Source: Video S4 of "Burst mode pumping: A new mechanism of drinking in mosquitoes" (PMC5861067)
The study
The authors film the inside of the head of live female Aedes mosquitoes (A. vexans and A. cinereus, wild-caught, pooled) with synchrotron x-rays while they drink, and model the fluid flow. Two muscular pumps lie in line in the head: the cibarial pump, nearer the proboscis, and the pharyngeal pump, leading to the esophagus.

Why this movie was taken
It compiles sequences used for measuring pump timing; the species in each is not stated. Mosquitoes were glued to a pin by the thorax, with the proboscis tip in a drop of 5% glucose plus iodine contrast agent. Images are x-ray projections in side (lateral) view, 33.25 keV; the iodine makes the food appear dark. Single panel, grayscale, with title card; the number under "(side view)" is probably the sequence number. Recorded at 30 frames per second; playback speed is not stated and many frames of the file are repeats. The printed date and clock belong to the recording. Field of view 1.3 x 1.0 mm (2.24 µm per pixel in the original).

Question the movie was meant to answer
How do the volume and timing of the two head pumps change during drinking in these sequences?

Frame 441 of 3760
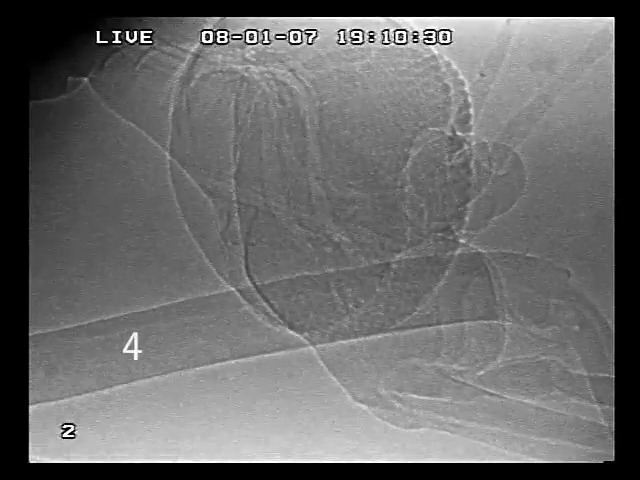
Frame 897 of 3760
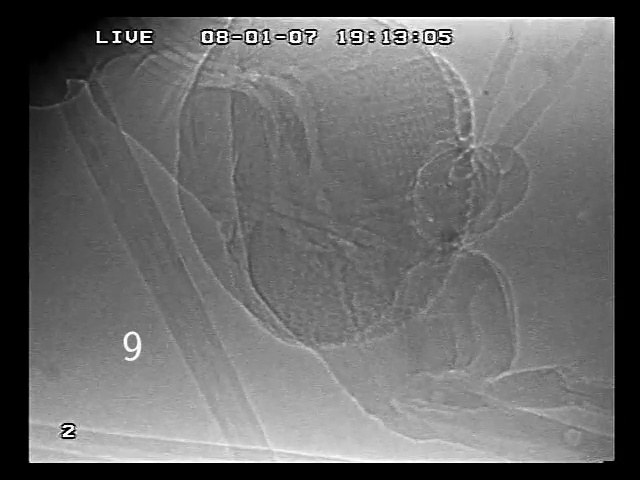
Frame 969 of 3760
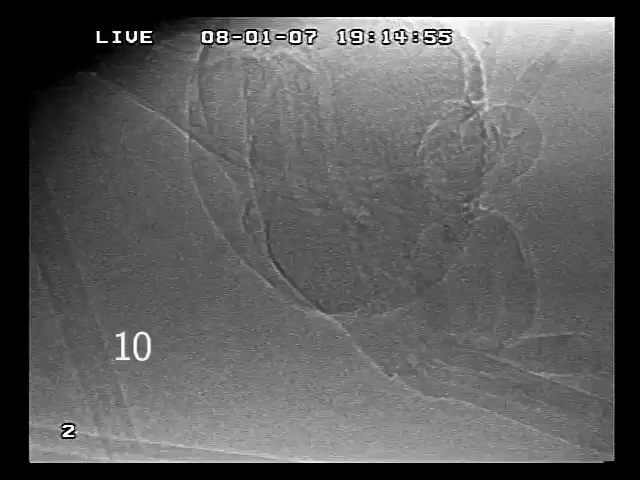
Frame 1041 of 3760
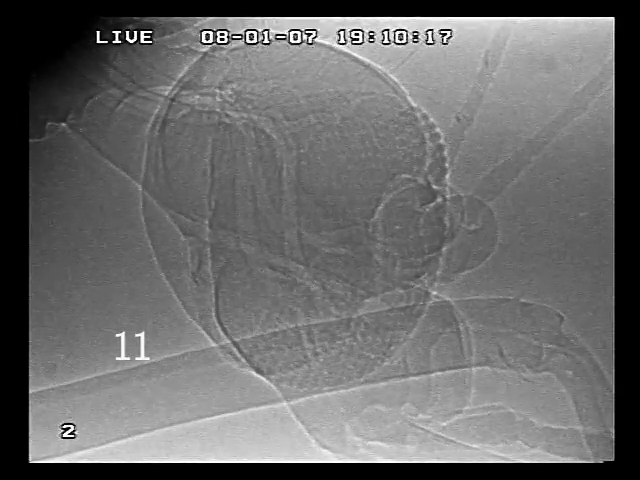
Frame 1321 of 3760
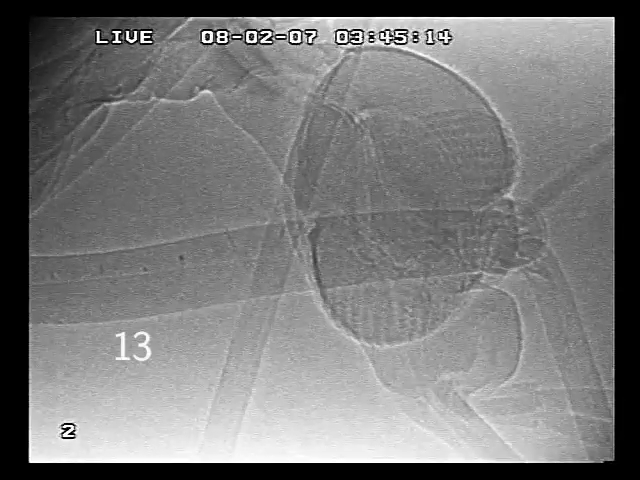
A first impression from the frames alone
A burst can leave liquid in the front pump, and a small second stroke follows about 0.2-0.3 s later. Seen in the slowed replays: the pharyngeal pump clears while the cibarial region is still dark. A weaker darkening then appears at the front edge of the pharynx, and the front pump clears or fades with it. The authors give this its own number (24) in one clip. Inference: the front pump's recoil is not locked to the pharyngeal recoil, so the burst may be a two-step program of main stroke and clearing stroke. Alternatively, the second stroke is the first beat of resumed small-stroke pumping. Caution: the oblique dark fan in the middle of the head is partly present before the stroke in recording 25 (frame 2865), so some of it may be fixed anatomy or head tilt.

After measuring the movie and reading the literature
Small throat stroke sometimes follows a mosquito's gulp
In 5 of 22 large gulps that could be followed, from only two mosquitoes, a further rear-pump stroke came 0.2-0.3 s later, and in 4 of those the front pump was still holding liquid until then; in one mosquito this looks like the next ordinary drinking beat, in the other the cause is open.

A drinking mosquito draws liquid through a front (cibarial) and a larger rear (pharyngeal) pump. In a burst both swell once and empty. The first reader proposed that the front pump is sometimes left full and that a small second stroke clears it.

It is there, but uncommon. Of 22 lateral bursts that could be followed, 5 show a clear second stroke and 4 of these a front pump that stays full until then; all come from two heads. In recording 25 the rear pump empties within one 93-ms sample while the front pump keeps 86%, then 77%, of its absorption. At +280 ms a fan at the front edge of the rear pump darkens and the front pump is empty. Recordings 23/24 repeat this. The fan is absent before and after, so it is liquid. Recordings 9 and 5 show weaker versions; in 8 the front pump was already empty. Recording 4 drains a retained load with no second stroke. S3 has none in 2 bursts and S6 none in 4, and Fig. 5 shows a burst in the opposite order.

The cause is untested. The beat period of these animals could not be measured, one has no ordinary-pumping movie, and the rear-pump gain exceeds the front-pump loss by about 1.3-2 times in uncalibrated grey levels, so equal transfer failed as a test.

For the head in recordings 5, 8 and 9 an ordinary beat is the best reading. One to three seconds after recording 5, ordinary strokes measure 0.043 and 0.029 against 0.030 for the second stroke and 0.101 for the burst, at the same front-edge place; the burst covers nine times more area. Most bursts occur inside continuous pumping, and the delay fits a 4 Hz beat.

The head in 23-25 does not fit so well. Its second stroke is large, 425 against 592 and 613 against 451 in local darkening, and none follows in the frames available. A weaker second burst or a clearing stroke remains possible.

The paper describes and models one stroke of each pump, ending together with a 98-ms spread. Event 24 in the movie is the second stroke after 23; if it is among the 31 burst cycles, a follow-up stroke was counted as a burst (inference). An earlier x-ray study, read in passages, gives phase-averaged ordinary cycles only. The observation is real in two animals; a two-step program is unproven. Full-rate video before and after each burst would decide.

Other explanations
Programmed two-part burst (main plus clearing stroke), about 0.15. For: both bursts of the 23-25 head show it at the same sampled delay, with CP held full and nothing seen afterwards. Against: 17 of 22 followed bursts lack a clear second stroke; recording 4 drains a retained load without one; in one head the stroke matches ordinary beats in size and place.

A second, weaker burst, as the numbering of event 24 implies, about 0.2. For: its size in 23/24 and 25. Against: no new CP filling phase, and it occupies mainly the front, not the rounded rear lumen.

Passive release of the CP load without active PP expansion, about 0.07. For: CP loss and front gain fall in the same 93-ms interval. Against: gain exceeds loss (weak).

Head tilt, fixed anatomy or splice, about 0.03. Against: fan absent before and after, seen in two recordings and also in the normal-speed copy at 2885. The head does move 20-40 px in these bursts, so baselines there are uncertain.

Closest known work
PMC5861067 (source, opened): same bursts; mean pump ends near-simultaneous, bursts embedded in continuous pumping. Left as new: in individual bursts CP can stay full about 0.2 s after PP clears, then drain as PP makes another stroke (4 of 22). PMC4604556 (opened, passages only): Aedes togoi and Anopheles sinensis by x-ray; ordinary cycles with a phase shift between pumps and 3.9 +/- 1.2 Hz in Ae. togoi; data are phase-averaged, and the passages read have no bursts or follow-up stroke. PMC5619709 (Aedes albopictus sucking; title and opening only, not opened). PMC11616994 (Drosophila swallow control; abstract opening only, not opened): neurons coordinating cibarium filling and emptying; other insect, other question. Four searches found no paper on a stroke after a burst (titles and abstracts of open papers only).

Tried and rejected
Whole-head registration left baseline gradients when the head tilted; ring background was subtracted instead. The PP mask of recording 23 in a check caught the head edge and is not used. Automatic ROIs in S6 failed in most sequences and were replaced by blob tracking, which finds the bursts of sequences 1, 2, 3 and 6. Beat period and CP trace in S2 could not be measured. Volume balance was tried and came out unequal. A check failed on a library argument. Archive names of S2 and S3 appear swapped relative to their title cards.

